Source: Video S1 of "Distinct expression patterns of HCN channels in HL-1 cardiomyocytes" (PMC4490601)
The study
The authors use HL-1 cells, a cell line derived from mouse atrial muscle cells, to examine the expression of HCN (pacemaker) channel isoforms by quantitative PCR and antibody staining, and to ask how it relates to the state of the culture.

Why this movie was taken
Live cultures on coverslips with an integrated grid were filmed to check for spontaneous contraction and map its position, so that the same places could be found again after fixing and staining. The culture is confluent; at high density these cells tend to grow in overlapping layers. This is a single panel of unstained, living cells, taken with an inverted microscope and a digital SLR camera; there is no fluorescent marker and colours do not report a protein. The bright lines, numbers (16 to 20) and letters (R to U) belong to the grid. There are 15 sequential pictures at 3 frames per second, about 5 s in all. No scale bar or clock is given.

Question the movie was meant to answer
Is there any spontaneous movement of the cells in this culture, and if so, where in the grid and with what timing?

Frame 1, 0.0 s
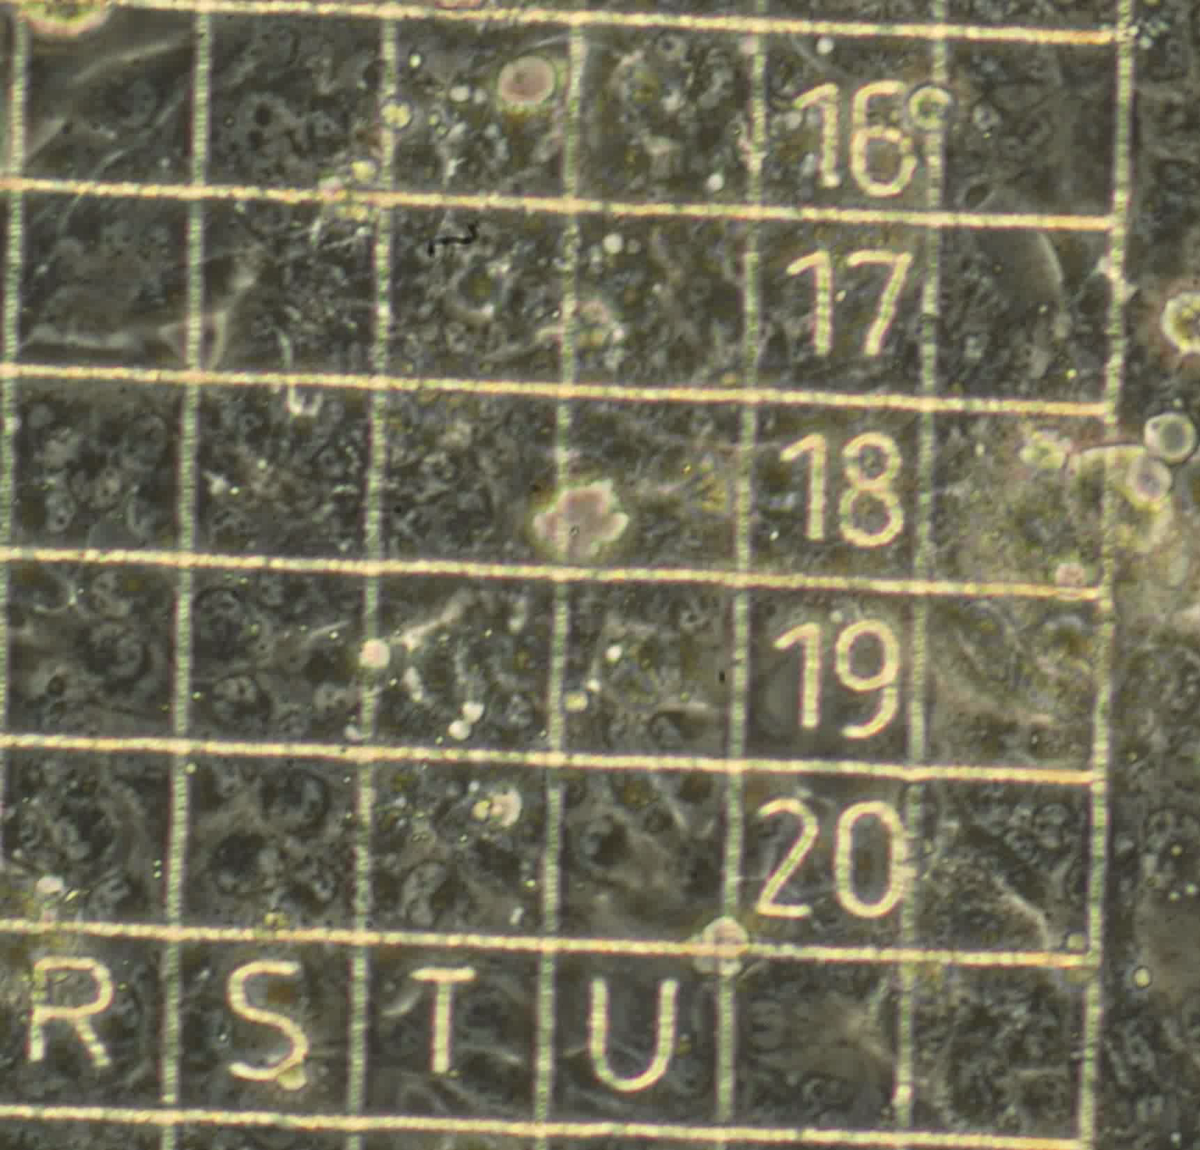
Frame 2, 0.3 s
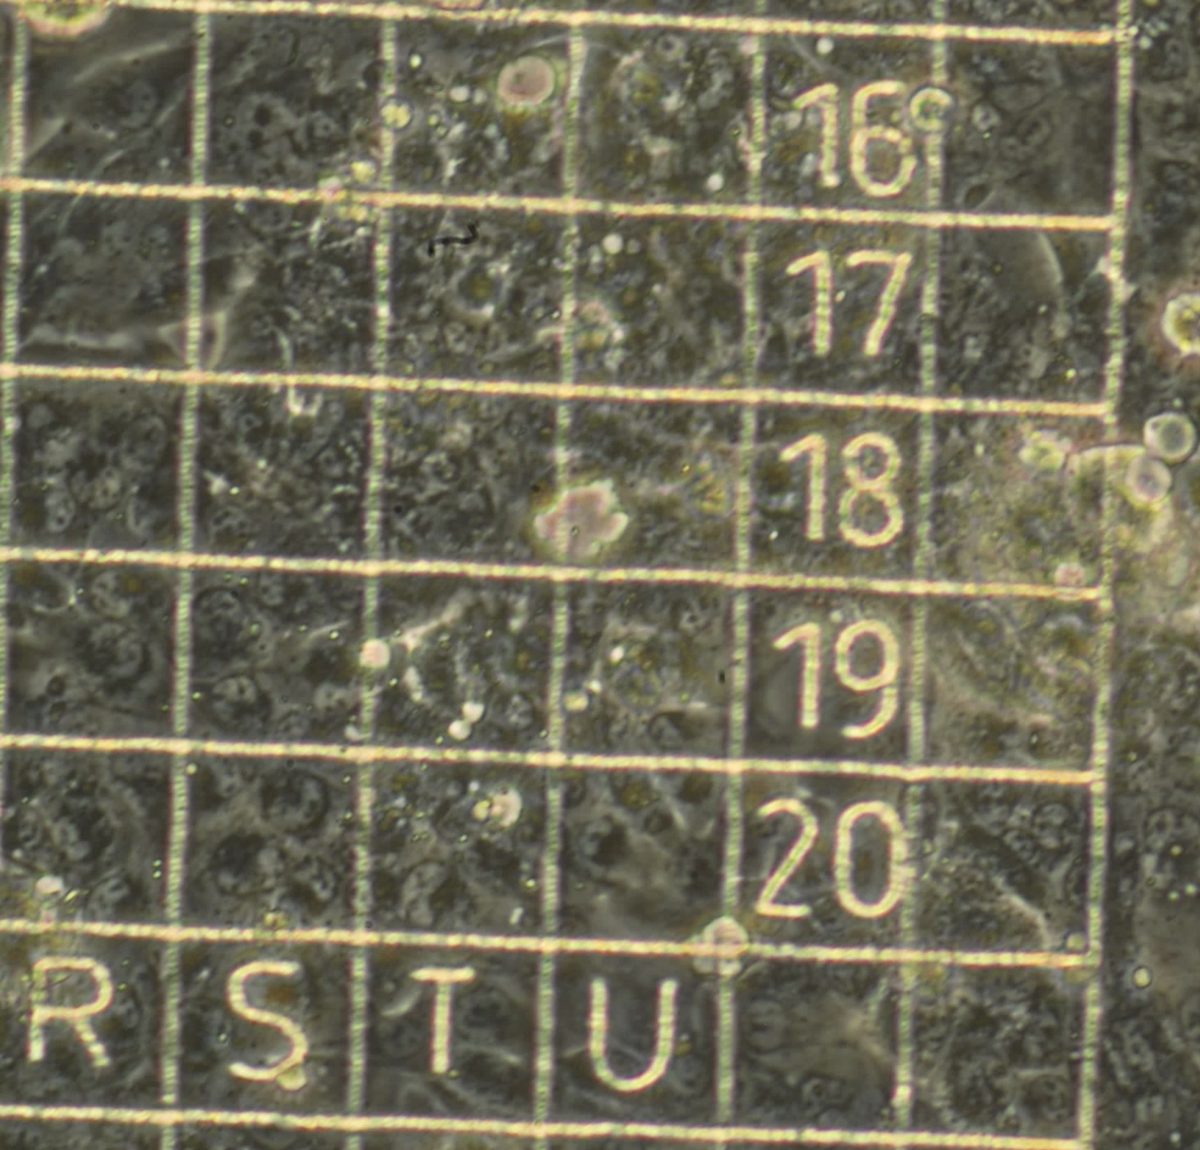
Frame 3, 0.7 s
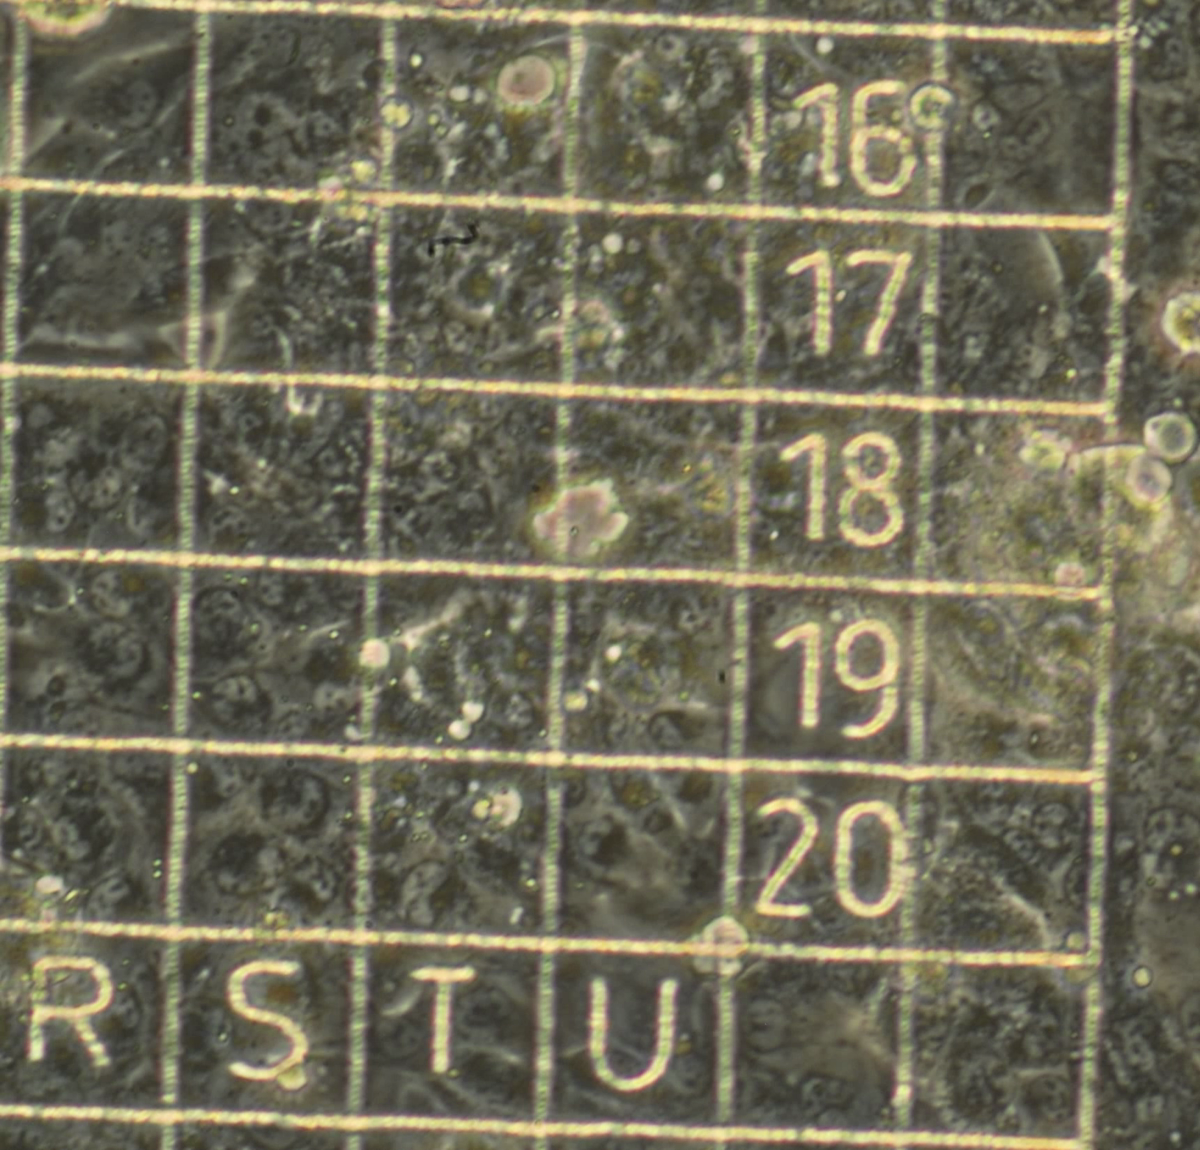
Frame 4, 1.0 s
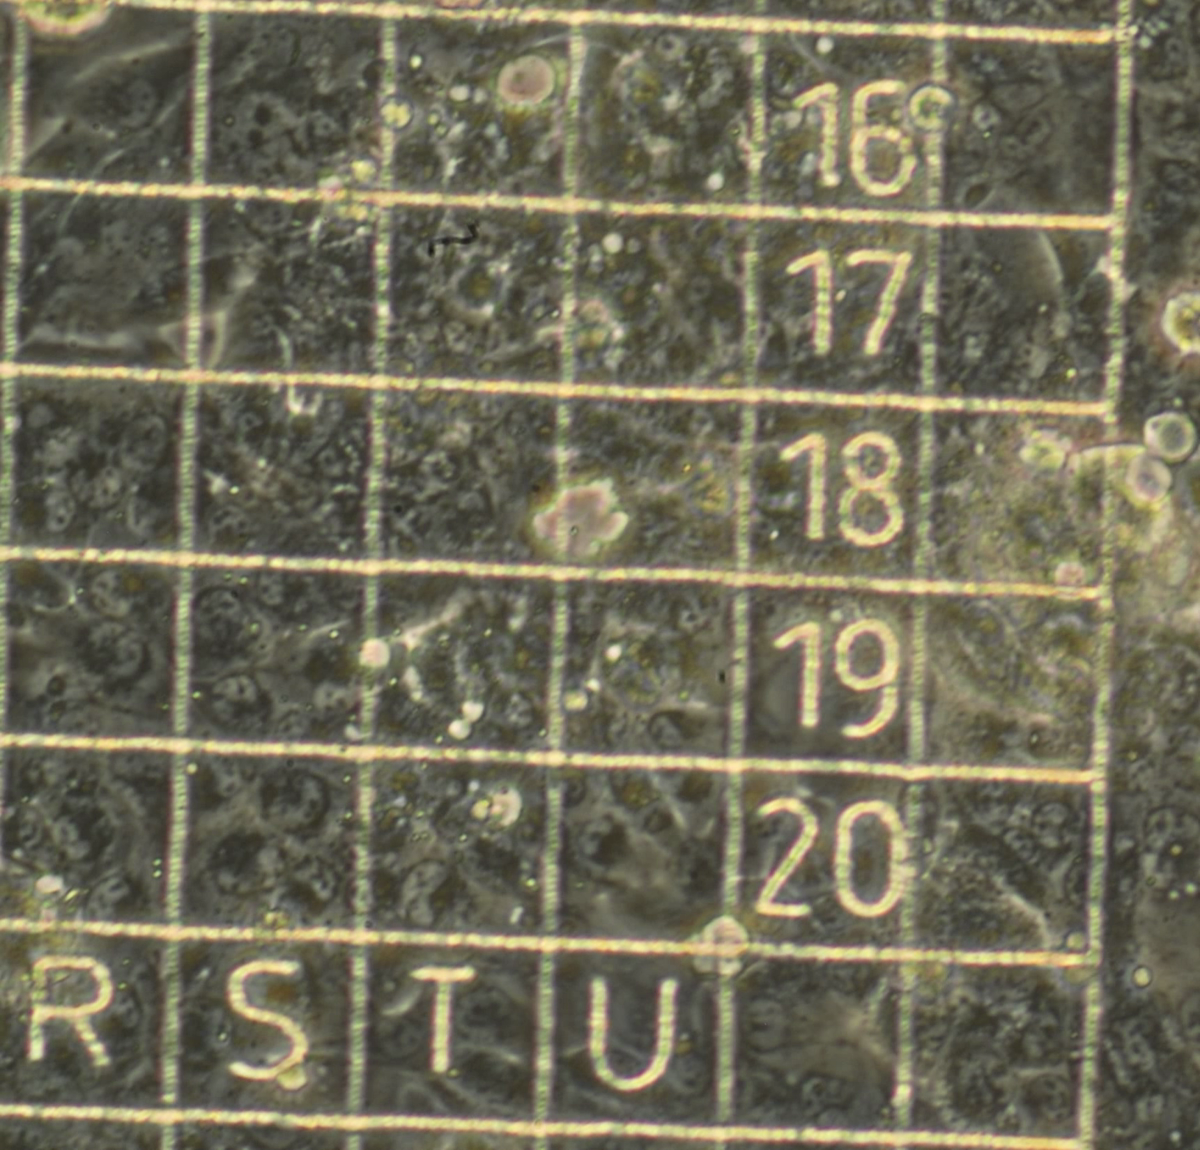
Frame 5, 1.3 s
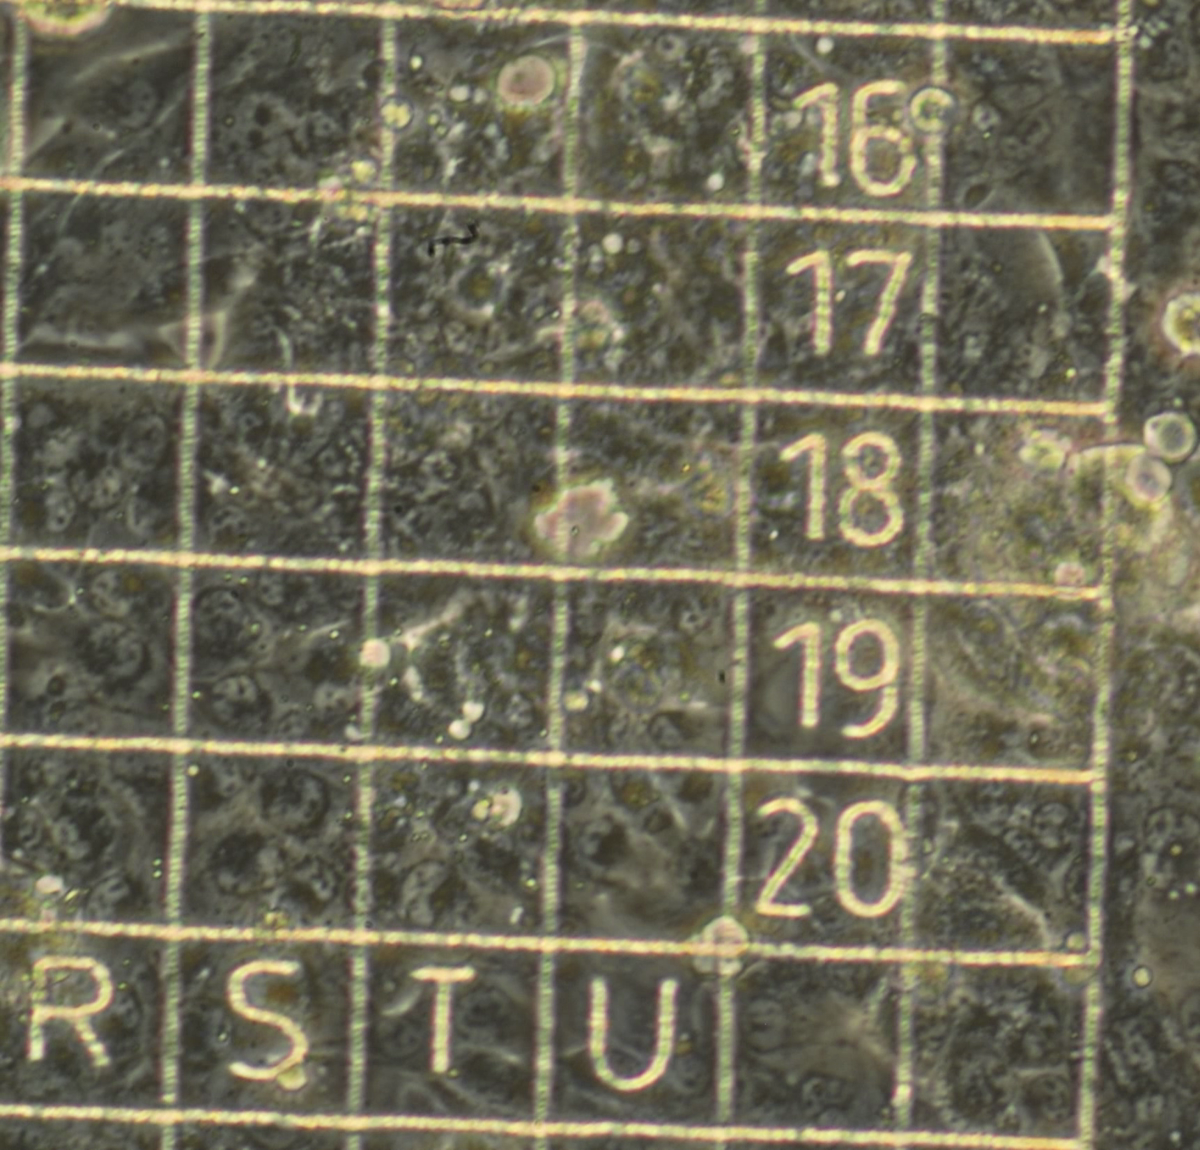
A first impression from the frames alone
The separate movements may be one convergent contraction centred near the U18/U19 region, rather than two active sites. Seen in the frames: on each tug (frames 2, 5, 8, 11, 14) the U19 body moves toward the row numbers. T18 and T19 move toward column U, U17 moves toward row 18, and the row-number side of U18 moves back toward the T/U line. The notes took the opposed movements in U18 as a second shortening site. The same vectors could also point inward to one contractile group across U18 and the row-number side of U19, with the conspicuous body sitting on its towed margin. Inference: the cells that shorten may then not be the ones carrying the moving body, so staining 'the moving spot' in U19 could sample passive cells.

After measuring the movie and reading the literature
Two neighbouring heart-cell patches contract together, not one
In this one film of a layer of cultured heart-like cells, all five beats pull the cells inward toward two separate spots about one grid square apart rather than toward one, and the most visibly moving spot is itself being squeezed on one side, so it cannot be called merely dragged.

What could not be tested comes first: there is one field, five beats, no second movie, no marker for sarcomeres or calcium, and three frames per second.

The first reader saw cells around a clump in U18 and U19 tugged inward, and proposed one contraction rather than two, with the eye-catching U19 body riding on its dragged margin. The tugs are real: after removing drift, motion appears in frames 2, 5, 8, 11 and 14 and in none of the ten between. The directions listed are right, and the '18' square also moves inward.

The single-centre reading fails. The layer converges on two places, in U18 and in U19, about 1.3 grid squares apart, in 5 of 5 beats and in 0 of 10 relaxed frames. U20 and the '19' square barely move, which the reader had named as refuting. I asked whether the masked grid line, or one long contractile group, could look like two centres. Synthetic single centres, a strip and an ellipse all came back as one core with strong shortening midway; the real midpoint shows almost none.

Several measurements limit this. The gap is stretched only along the rows; its net change is within noise; its number side shortens weakly in 5 of 5 beats, so a thin bridge may link the patches. The cores merge at the lowest threshold. False small sinks arose in 4 of 10 relaxed frames, all in the '19' square.

The idea that the moving body is passive is not supported either. Its brightest spot moves most, but distances from its bright spots to its central vacuole shorten by about 2 to 3% in 5 of 5 beats, while other distances across it lengthen. My earlier estimate that it shortens a third as much as the core depended on smoothing. It may be contractile, towed, or tilting debris.

That convergence means active shortening is inferred. Both patches act in the same frame, but which leads, and how they are coupled, is unknown.

The paper outlines contractile clusters, sometimes several per field (Fig. 4), and reports no HCN staining in them. The Figure S3 image could not be opened. PMC5583397 already used convergence to separate contractile centres from passive tissue, and PMC3938655 describes synchronously contracting HL-1 clusters. What is left is one more example of known behaviour.

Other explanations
1. One contractile centre between U18 and U19 (the first reader's reading): about 5%. Against: two cores in 5 of 5 beats, synthetic single centres and elongated groups all returned as one core, U20 and the '19' square not moving inward. For: weak convergence on the number-side strip, same-frame timing.
2. One connected group with two strong ends and a weak bridge: about 30%, as a refinement of the best explanation. For: number-side strip converges in 5 of 5 beats. Against: midpoint net shortening within noise.
3. Only one active patch, the other a passive reaction: about 8%. Against: both converge strongly, and U18 has opposed side vectors (+0.89 and -0.99 px). Not tested: thickness change, layered cells, uneven stiffness or adhesion, which can shift convergence.
4. Drift, focus or grid-mask artefact: under 3%. Against: rhythm, opposed vectors, 10 relaxed frames and synthetic controls.
5. On the body alone, passive towing: cannot be excluded, about 35%. For: block-averaged convergence at the body (0.010 at 24 px smoothing) is about a third of core B. Against: that ratio is about 0.8 at 16 px and 0.24 at 32 px, so it depends on the smoothing, and landmarks show 2 to 3% shortening.

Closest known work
Nearest opened: PMC5583397 (passages): optical flow in iPSC-derived cardiomyocyte cultures; convergence separates contractile centres from passively moving tissue, centres often do not lie where displacement is high, and convergence correlates with myosin IIa. Same: method and several centres in one field. Left as new: only that one HL-1 field shows two such centres in five beats.
PMC3938655 (opened by passages): HL-1 is functionally heterogeneous and forms clusters of synchronously contracting cells. Same: patchy, synchronous contraction in HL-1. Differs: no displacement mapping in the passages read.
PMC4490601 (source, opened): the same movie, outlines only.
Search abstracts only, not opened: PMC6895104, PMC3123623 and PMC5805275: strain or motion measurement, and synchronisation of two cardiomyocyte networks through fibroblasts.

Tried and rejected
My first draft said two thirds of the moving area is dragged or stretched and that the body moves far more than it shortens; both are withdrawn. Only 198 of 605 moving sites converge by more than 0.5% and 80 stretch by that much, but single-group synthetic fields also gave only 48% (164/339, 180/375) against 31 to 35% in real beats, so the fraction is method-dependent. The body claim went against the landmark test.
Unmasked flow is biased by static grid lines. Masked Lucas-Kanade gave the same two-sink picture but was noisy, so block matching was used. Parametric sink fits were poor (R2 0.31 for one, 0.42 for two, centres off-target): not evidence either way. Tug size grew over the beats (late/early 1.09 to 1.35 by square) without separating the patches cleanly; sampling drift is possible. Grid pixels themselves shifted about 0.3 px in contracted frames where cells overlie them. Beat rate: nominally 1 per s, but a faster rhythm aliased at 3 frames/s is possible.

